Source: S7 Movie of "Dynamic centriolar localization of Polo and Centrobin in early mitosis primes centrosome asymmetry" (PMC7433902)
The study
The authors film and perturb centrosomal proteins in neuroblasts (neural stem cells) of Drosophila larval brains. They ask how the two centrosomes of one cell come to differ, and what this means for their activity as microtubule organizing centers (MTOCs). Neuroblasts divide into a new neuroblast and a smaller ganglion mother cell (GMC).

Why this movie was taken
It tests mistargeting of the mitotic kinase Polo. The neuroblast expresses a GFP::Polo transgene (green), the microtubule marker mCherry::Jupiter (white) and PACT::vhhGFP4, an unlabelled anti-GFP nanobody fused to a centriole-targeting domain, designed to trap GFP-tagged protein mainly on the older (mother) centriole. Jupiter and the nanobody are driven by neuroblast-specific worGal4. Live spinning-disc imaging in an intact brain; one merged panel. Red arrow: centrosome inherited by the neuroblast; blue arrow: centrosome inherited by the GMC. Clock in hh:mm, from -00:09 to 01:03, about 3 min per frame; 00:00 is telophase of the first division. Scale bar 3 µm.

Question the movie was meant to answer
With Polo trapped this way, how do the two centrosomes behave, in microtubule organizing activity and position, between one division and the next?

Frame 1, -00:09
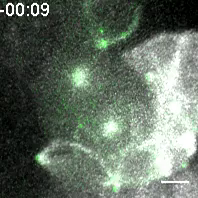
A larval brain neuroblast divides asymmetrically, renewing itself and budding off a GMC. Its two centrosomes normally differ. In wild-type neuroblasts, other work shows that the younger, daughter-centriole centrosome keeps Polo and pericentriolar material through interphase, stays an active MTOC at the apical cortex and is retained by the neuroblast. The mother-centriole centrosome sheds Polo, loses its microtubules and drifts away, then matures again at mitotic entry near the basal side and passes to the GMC. This asymmetry also helps fix the next spindle axis. Here, the PACT nanobody should hold GFP::Polo on centrioles, mainly the mother, testing whether losing Polo is what silences that centrosome and frees it to move.

Now the neuroblast is in mitosis, nine minutes before telophase. Two well-separated centrosomes, about 6–7 µm apart, each concentrate GFP::Polo within a compact Jupiter-labelled aster, so both are active MTOCs. That alone reveals no mistargeting, because both centrosomes normally recruit Polo in mitosis. No clear spindle links them, so the cell is probably in prophase or prometaphase, though a spindle could lie out of focus. Neither centrosome carries an arrow yet, so their fates cannot be assigned. Neighbouring cells, some very rich in Jupiter, crowd the neuroblast.

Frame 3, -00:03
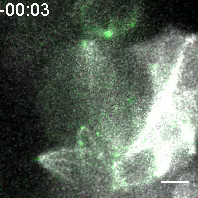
The neuroblast completes its bipolar spindle, reaching a metaphase-like shape by -00:06, and then appears to enter anaphase. Jupiter-labelled microtubules span the gap between two Polo-marked poles that now sit nearly 11 µm apart, up from 6–7 µm. This fits the earlier prophase/prometaphase reading, with motors and growing microtubules probably pushing the poles apart. Small Polo puncta scattered around mid-spindle would suit kinetochores, where Polo is known to sit in mitosis (PMC11682627). By -00:03 the band is wider and much fainter and the presumably apical pole lies close to the cell edge, which would suit anaphase, although chromosomes are unlabelled and defocus could also dim the spindle.

The broad Polo and Jupiter asters shrink to small foci as the spindle forms, the one farther from the bright Jupiter-rich neighbours being clearer. A wild-type Polo::EGFP neuroblast from the same study shows the same change over the same three-minute step, so this is probably normal reorganization, with microtubules moving from asters into the spindle, rather than an effect of the nanobody. The remaining foci could include nanobody-held Polo, but they do not yet show trapping on one centriole.

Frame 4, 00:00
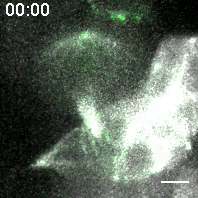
The neuroblast has reached telophase and cytokinesis is under way, confirming the earlier reading of anaphase. Jupiter-labelled microtubules that formed a faint, broad band three minutes ago are now a dense bundle about 4–5 µm long between the large neuroblast and the small GMC side, where the outline pinches inward. This is the central spindle, probably being squeezed together by the contractile ring. Polo streaks and dots lie beside and beyond its GMC end; within the bundle the merged signal is too bright to judge Polo. Polo is known to load onto central-spindle microtubules and the midbody (PMC11682627), so these may belong to the cleavage site, though some could lie on neighbouring membranes.

At the opposite, presumably apical, end, the neuroblast's centrosome keeps a compact Polo focus, with a thin microtubule cap spreading along the cortex. It therefore still organizes microtubules at mitotic exit. Its mother and daughter centrioles are not resolved, probably because they have not yet separated, so one focus cannot show which of them holds Polo. The GMC's centrosome cannot be picked out reliably.

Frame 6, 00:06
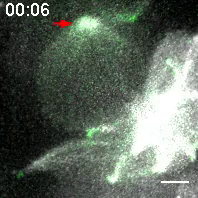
The neuroblast rebuilds a strong MTOC as it exits mitosis, while the division behind it is finishing. The small Polo focus of telophase has grown into an aster about 2.5 µm across at the presumably apical cortex, rich in both Polo and Jupiter. At 00:03 faint microtubules fan from it along the cortex. Polo probably promotes pericentriolar material and γ-tubulin recruitment here, although some brightening could be focus. This is not yet evidence of trapping: in wild type the daughter centrosome also stays active, and this one still looks undivided, so its mother and daughter centrioles cannot be scored separately.

At the cleavage site, the central spindle has shortened into a compact bar and then a faint remnant, with Polo concentrated beside it. This looks like midbody formation, with the bundle tilting, probably as the daughters shift. The neuroblast has rounded up above its narrow boundary with the GMC. Ingression is advanced, but abscission itself is not visible.

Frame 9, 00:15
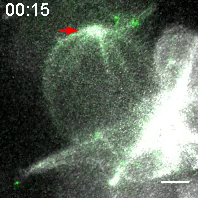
The neuroblast settles into interphase with its centrosome still working as an MTOC and still anchored at the presumably apical cortex. From 00:09 Jupiter-labelled microtubules run from it along the cell edge. An inward bundle, faint at first, is clear by 00:15, reaching about 3–4 µm past a dim region that is probably the re-formed nucleus. GFP::Polo accompanies these fibres; in other fly cells Map205 holds Polo on interphase microtubules (PMC11682627), which could explain this.

The round aster has become a wider, flatter cap, about 3.2 µm across instead of 2.7 µm. That might be early separation of the mother and daughter centrioles, or just microtubules spreading along the cortex. No second focus leaves, so it still cannot be said which centriole holds Polo, and activity here remains what wild type would also show.

At the neuroblast–GMC boundary the central spindle remnant has gone, while its Polo patch shrinks to a compact spot that persists through 00:15. This suits a midbody, which in larval neuroblasts usually stays at the new neuroblast–GMC interface after cytokinesis (PMC6138640).

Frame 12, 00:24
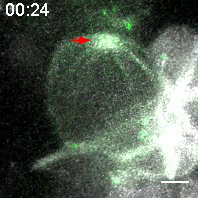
The neuroblast spends these nine minutes in interphase keeping one strong, cortically anchored MTOC while its microtubules remodel. The presumably apical cap stays rich in Polo and Jupiter and holds its width at about 3.1–3.5 µm, without resolving into two foci. Its bundles change every few minutes: a pair flanks the dim nuclear region at 00:18, a thin inward fibre shows at 00:21, and by 00:24 one bundle follows the cortex and a fainter one runs inward. This suggests continual growth and loss of microtubules around the nucleus, though fibres also pass in and out of focus.

No centrosome visibly leaves the cap. Mother and daughter centrioles may be separating within it, with trapped Polo keeping both active, but a weak mother centrosome outside this plane would look the same.

The Polo spot on the neuroblast–GMC boundary persists and shifts about 2.5 µm along it; it is probably a displaced midbody remnant, although a GMC centrosome is possible.

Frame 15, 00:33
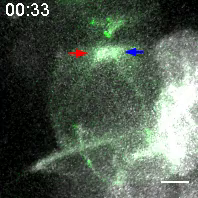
The neuroblast's two centrosomes can now be told apart, and both are active MTOCs at the presumably apical cortex. By 00:27 the cap shows two adjoining lobes about 1.2–1.3 µm apart with similar Jupiter, both rich in Polo although its signal is too close to saturation to compare finely. The arrows assign one to the neuroblast and the other to the future GMC. This makes the unseen, weak mother centrosome I left open unlikely.

In a wild-type Polo::EGFP neuroblast from the same study, only the apical aster is visible at this stage; the GMC-destined mother centrosome has shed its activity. Here it stays beside its partner through 00:33, with no clear widening of the gap. At 00:30 an inward bundle about 4 µm long appears to arise from its side. Nanobody-held Polo probably sustains its pericentriolar material, and its microtubules may help hold it near the cortex. The bundles fade by 00:33, perhaps partly through focus.

A thin Polo-dotted microtubule strand now crosses the neuroblast–GMC boundary. Its inner end is the Polo spot already on that boundary, so it may be midbody-associated; in other larval neuroblasts, membrane tubules extend from this interface around the midbody (PMC6138640). A bridge remnant or an overlapping cell's fibre would look similar.

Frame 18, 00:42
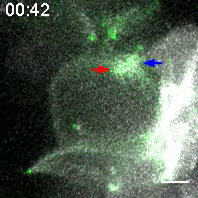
The neuroblast keeps both centrosomes active and paired while shifting them together, so trapped Polo seems to hold the GMC-destined centrosome in the daughter centrosome's behaviour. The foci are about 1.6 µm apart at 00:36, merged at 00:39 and again lobed about 1.2 µm apart at 00:42, with no lasting widening. The pair's axis swings by roughly 45° over this time, so the merging is probably rotation or focus. At 00:36 the GMC-destined focus is smaller and poorer in Jupiter, but by 00:42 the two are alike again, so it was not being silenced.

The pair moves about 2.5 µm toward the Jupiter-rich neighbours, mostly by 00:39, still beneath the cortex. Some of this reflects the cell's upper outline reshaping and rounding; cortical pulling on shared microtubules could do the rest. The dim nuclear region persists and no spindle forms.

The strand crossing the neuroblast–GMC boundary is no longer visible by 00:36, leaving the same small Polo spot, with a little Jupiter, inside the neuroblast's outline. It may be a midbody remnant taken in by the neuroblast, which happened in 17 of 51 cell cycles in other larval neuroblasts (PMC6138640).

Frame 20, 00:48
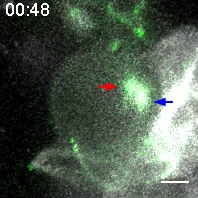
The neuroblast still holds both centrosomes together as active MTOCs, and they reposition as a unit. The pair drifts only about 0.5 µm by 00:45, then by 00:48 lies about 2.5 µm further along the side facing the Jupiter-rich neighbours, its axis turned by about 90° so that the GMC-destined centrosome leads. The foci remain about 1.5–1.8 µm apart, so this is not the separation expected of a wild-type mother centrosome. Cortical dynein pulling on their shared asters could rotate them, but nearby cells also change abruptly at 00:48, so rolling of the neuroblast or a focus shift may contribute.

Jupiter is about 15% brighter on both centrosomes by 00:48 and the Polo-rich cloud around them is larger, while the dim nuclear region is less distinct and the cell looks rounder. Maturation toward mitosis may be starting, although no spindle is visible.

The Polo spot near the GMC boundary persists, and at 00:48 a Polo-dotted strand extends from it again. Its absence in between was therefore probably focal, and it again fits a midbody-associated structure at the neuroblast–GMC interface, though it could trace the neuroblast's edge.

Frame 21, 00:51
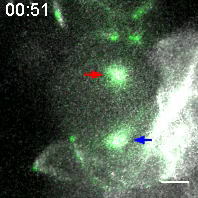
The neuroblast finally splits its centrosome pair, probably as it enters mitosis, and both centrosomes move apart as fully active MTOCs. The gap, never above about 2 µm since 00:27, jumps to about 7 µm within three minutes. The GMC-destined centrosome does most of the travelling, about 5 µm toward the boundary with the earlier GMC, while its partner shifts about 2 µm back toward the presumably apical side.

Each centrosome carries a broad Polo- and Jupiter-rich aster, the GMC-destined one if anything larger, so it was not silenced in order to leave. In wild type, separation begins early in interphase as the mother centrosome sheds its microtubules; trapped Polo seems to have delayed it here. Another neuroblast in the same study, with nanobody-trapped Polo::EGFP, also splits its pair only just before mitosis. The late, fast split probably uses prophase machinery, kinesin-5 pushing and dynein pulling on strong asters, although rotation of a pair partly overlapping in depth could exaggerate the speed.

No spindle spans the gap yet. The spacing matches that at -00:09, supporting the maturation suspected at 00:48.

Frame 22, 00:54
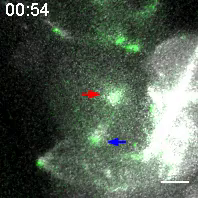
The neuroblast appears to be moving from prophase into early spindle assembly, with its two centrosomes turning into facing poles. The gap shrinks from about 7 to 5 µm and the axis tilts by roughly 25°, as the neuroblast-destined centrosome moves about 2.3 µm inward and the GMC-destined one slides a similar distance sideways, away from the Jupiter-rich neighbours. A faint Jupiter-labelled bundle now points from the GMC-destined centrosome toward its partner. After nuclear envelope breakdown, microtubules capturing chromosomes and minus-end motors such as Ncd could draw the poles inward. However, nearby cells shift too, so a spindle tilting in depth could shorten the apparent gap.

Both asters contract. The neuroblast-destined one becomes smaller but keeps its bright Jupiter core, while the GMC-destined one also loses about a quarter of its Jupiter brightness and narrows to a small Polo focus. Asters also shrink as the spindle forms in a wild-type Polo::EGFP neuroblast from the same study, and its GMC-destined aster is the weaker one at this stage. This is therefore probably normal mitotic reorganization plus defocus, rather than selective silencing of the mother centrosome by the trap. No complete spindle is visible yet.

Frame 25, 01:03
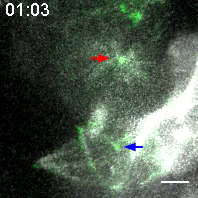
The neuroblast completes a second round of mitosis, forming a bipolar spindle and reaching telophase about an hour after the first, so two centrosomes kept active together do not prevent division. At 00:57 Jupiter and Polo fill a compact spindle, confirming early assembly at 00:54. It spans about 6 µm from the neuroblast's Polo focus to its opposite end, reaching nearly 8 µm by 01:00 as it broadens and fades, probably in anaphase, and the two centrosomes are about 9 µm apart by 01:03.

By 01:03 a dense Jupiter bundle about 3–4 µm long, carrying Polo, marks the central spindle. The neuroblast's outline curves inward nearby, consistent with furrowing, and the new GMC side lies close to the earlier GMC.

The neuroblast's centrosome keeps a Polo focus throughout and by 01:03 fans microtubules through its end of the cell. The GMC's centrosome has no distinct focus at 00:57 or 01:00, then reappears as a small Polo focus at 01:03. Its return favours defocus over lasting loss of Polo, so this does not show selective silencing.

The Polo-lined strand near the earlier GMC is not seen during spindle assembly and elongation but is back beside the GMC side at 01:03; it may be an interface remnant from the earlier division or a cell boundary.

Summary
A neuroblast normally makes its two centrosomes unequal: one keeps Polo and stays an apical MTOC, while the other is silenced and leaves. Here, nanobody-trapped Polo appears to keep both active. The neuroblast formed a spindle by -00:06 and reached telophase at 00:00. Its inherited centrosome rebuilt a Polo- and Jupiter-rich aster at the presumably apical cortex by 00:06 and organized changing interphase microtubules. From 00:27 that aster resolved into two adjoining active foci, which stayed within about 2 µm of each other until 00:48 and shifted together along the cortex, their axis turning as they went. By 00:51 they had split to about 7 µm, both with strong asters, probably in prophase. A spindle formed by 00:57, and the cell reached a second telophase at 01:03. Polo probably sustains pericentriolar material and microtubule nucleation, and the microtubules may anchor each centrosome near the cortex. Trapping Polo therefore seems to delay separation without blocking division.

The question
Both centrosomes remain active MTOCs once resolvable, and stay together near the cortex until just before mitosis. The two foci at 00:27–00:48 carry broadly similar Jupiter and are both rich in Polo, apart from a smaller GMC-destined focus at 00:36 that recovers by 00:42; at 00:51 they separate as two strong asters. In the study's wild-type Polo::EGFP movie, by contrast, only the apical aster is visible until the second centrosome appears far from it at 00:42 and matures. The expected early silencing and departure of the mother centrosome is not seen here. A second neuroblast with nanobody-trapped Polo::EGFP also keeps its pair together until just before mitosis.

The movie answers this partly. Behaviour is clear from 00:27 to 00:51, but before then the two centrosomes are unresolved. Polo is close to saturation in the merged panel, so its amounts cannot be compared finely. Centriole age is unmarked and the nanobody is invisible, so preferential trapping on the mother centriole is not shown. One cell per condition cannot prove that Polo causes the change.

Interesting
1. The centrosome pair moved to the side of the neuroblast by 00:48, yet the second division axis ended within roughly 15–25° of the first in this plane, with the new GMC near the old one. Cues other than centrosome position may set the axis; in other larval neuroblasts the interface with the last-born GMC provides one (PMC6138640). Confidence is moderate, since the cell may have rolled. Test: image Bazooka in 3D and ablate the last-born GMC.

2. Separation was sudden, about 1.8 to 7 µm within three minutes. Mitotic machinery may take over once early separation fails. Confidence is moderate; overlap in depth could exaggerate the speed. Test: faster 3D imaging with a nuclear-envelope marker, and inhibit the kinesin-5 Klp61F or dynein.

3. The centrosomal asters shrank to small Polo foci around spindle formation (-00:06 and 00:54–00:57) despite the trap, much as in the wild-type control. The trap may therefore override interphase shedding while leaving mitotic redistribution intact, perhaps because much of the Polo is exchangeable. Confidence is moderate for the similarity and low for the cause. Test: full-depth quantification and FRAP of GFP::Polo, with a centriole marker and tagged nanobody.

